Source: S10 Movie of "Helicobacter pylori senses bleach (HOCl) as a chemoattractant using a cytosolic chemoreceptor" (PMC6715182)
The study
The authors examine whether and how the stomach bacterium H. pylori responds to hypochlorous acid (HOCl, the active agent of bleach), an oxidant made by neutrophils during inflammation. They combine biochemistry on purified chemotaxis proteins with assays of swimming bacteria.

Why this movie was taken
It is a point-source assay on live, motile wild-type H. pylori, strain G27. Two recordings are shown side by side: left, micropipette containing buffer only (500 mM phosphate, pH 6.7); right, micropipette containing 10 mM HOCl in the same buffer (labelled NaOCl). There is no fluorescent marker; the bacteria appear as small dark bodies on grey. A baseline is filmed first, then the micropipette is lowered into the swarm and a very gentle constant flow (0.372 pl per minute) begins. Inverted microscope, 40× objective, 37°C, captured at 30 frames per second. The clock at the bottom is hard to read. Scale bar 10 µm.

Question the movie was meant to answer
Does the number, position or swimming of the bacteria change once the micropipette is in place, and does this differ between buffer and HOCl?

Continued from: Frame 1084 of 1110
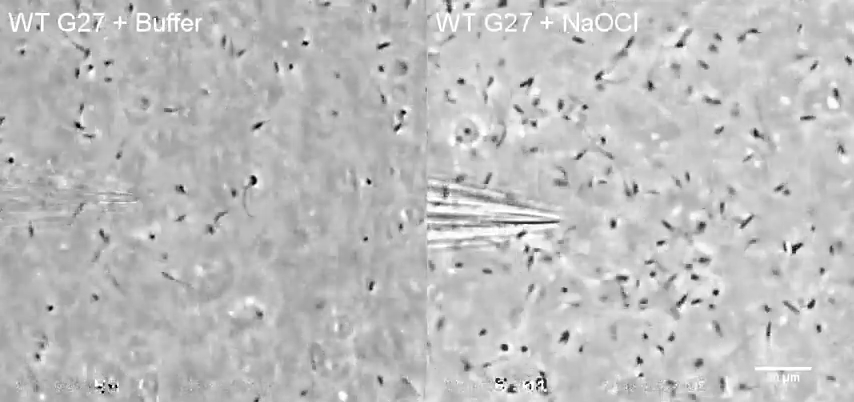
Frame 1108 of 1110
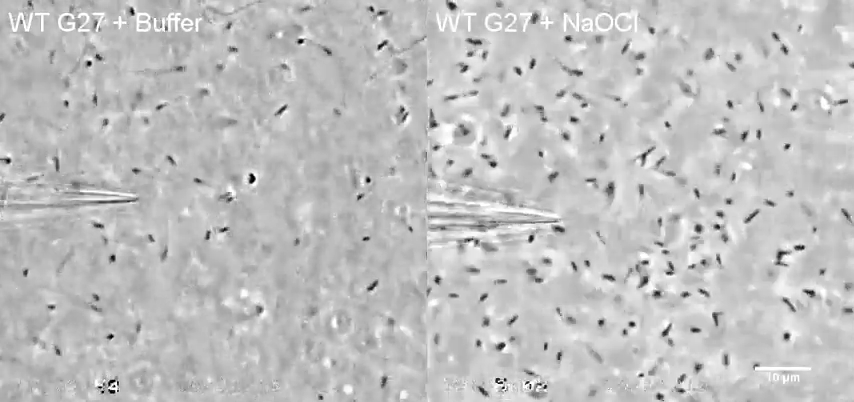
The bacteria end the recording clearly more numerous around HOCl than around buffer, which supports attraction. Over these 0.8 s the crowd roughly 15-30 µm from the HOCl tip persists, at about three times the buffer density there. Some compact cells linger for about 0.4 s while others swim through. The buffer tip sharpens in this interval, yet its field as a whole stays at less than half the HOCl density, so focus is not the cause.

About 10 µm ahead of the HOCl tip, a cell that was nearly still for 0.4 s moves off about 7 µm in the next 0.4 s, so it had paused rather than been paralysed. Another body sits just below the tip at the end. Over the last several seconds slow cells have been no more common close to HOCl than farther away, so trapping of slowed cells does not explain the crowd.

In work on TlpD, HOCl oxidises a zinc-binding cysteine, and the zinc-free receptor is thought to switch CheA off (PMC12871147), which would prolong inward runs. Such attraction might help *H. pylori* find inflamed tissue. This movie alone cannot identify the sensor.

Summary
*H. pylori* swims with polar flagella. In known pathways, chemoreceptors set CheA activity, and phosphorylated CheY promotes reversals, so an attractant should lengthen runs up its gradient. From 0 to about 5 s, both populations swam in independent directions, the fastest at roughly 30-40 µm/s, at similar densities of about a hundred cells per field, slightly fewer on the HOCl side.

The sources appeared at about 5 s across a cut, where the on-screen clocks jump by roughly 10 s (buffer) and 20 s (HOCl). Neither population responded at once, and at 9-13 s some fifty to sixty cells lay within 30 µm of the HOCl tip, close to baseline. The number then climbed steadily: about seventy by 16-18 s, eighty by 21-23 s, over one hundred by 29 s, and a plateau near one hundred and twenty from about 32 s. Buffer stayed near fifty.

Cells near HOCl kept changing places, and slow cells were not more common there, so recruitment of active swimmers, probably through lowered CheA activity, explains this better than paralysis or slowing.

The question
Answered for number: HOCl-side cells within 30 µm more than double from frame 412 to frames 943-1108, while buffer cells show no trend. Cells keep the same contrast throughout, so focus does not explain the rise.

Position also changes. The excess surrounds the source as a halo, strongest 15-30 µm from the tip (about three times buffer), weak beyond 45 µm, and nearly absent within 10 µm. Swimming continues in both fields. Individual reversals can be seen (frames 166-175 and 193-211), but no clear change in speed or reversal rate was resolved.

The result fits attraction and argues against repulsion, which in this assay opens a cleared zone (PMC5245789). In the companion recordings, strain PMSS1 gathers around HOCl even more strongly, while cells near the source do not increase in *cheA* or *tlpD* mutants, although the *tlpD* fields hold few cells. This supports a signalling response, but this movie has one recording per condition and an unseen start of exposure.

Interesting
1. Cells crowd 15-30 µm from the HOCl tip more than at the tip itself (frames 943, 1108). They might prefer an intermediate dose, but PMSS1 crowds right up to its tip, so pipette depth or strain could matter. Low confidence. Test several HOCl doses with three-dimensional tracking and a measured gradient.

2. Cells that touch or pass close to the HOCl tip usually leave within about a second, and one apparently left at about 30 µm/s. Brief exposure may be tolerated, or medium and cells may consume the oxidant. Moderate confidence for continued motility, low for the cause. Test with an HOCl probe, viability dye and thiol-free medium.

3. The excess becomes evident only about 10 s after the source appears in the movie and then grows for some 15 s. Recruitment from outside the view could set this pace, as could a slowly building gradient or a reaction product such as chloramines. Moderate confidence in the delay, since the cut hides when flow began. Test wider-field tracking of reversals and chloramine sources.

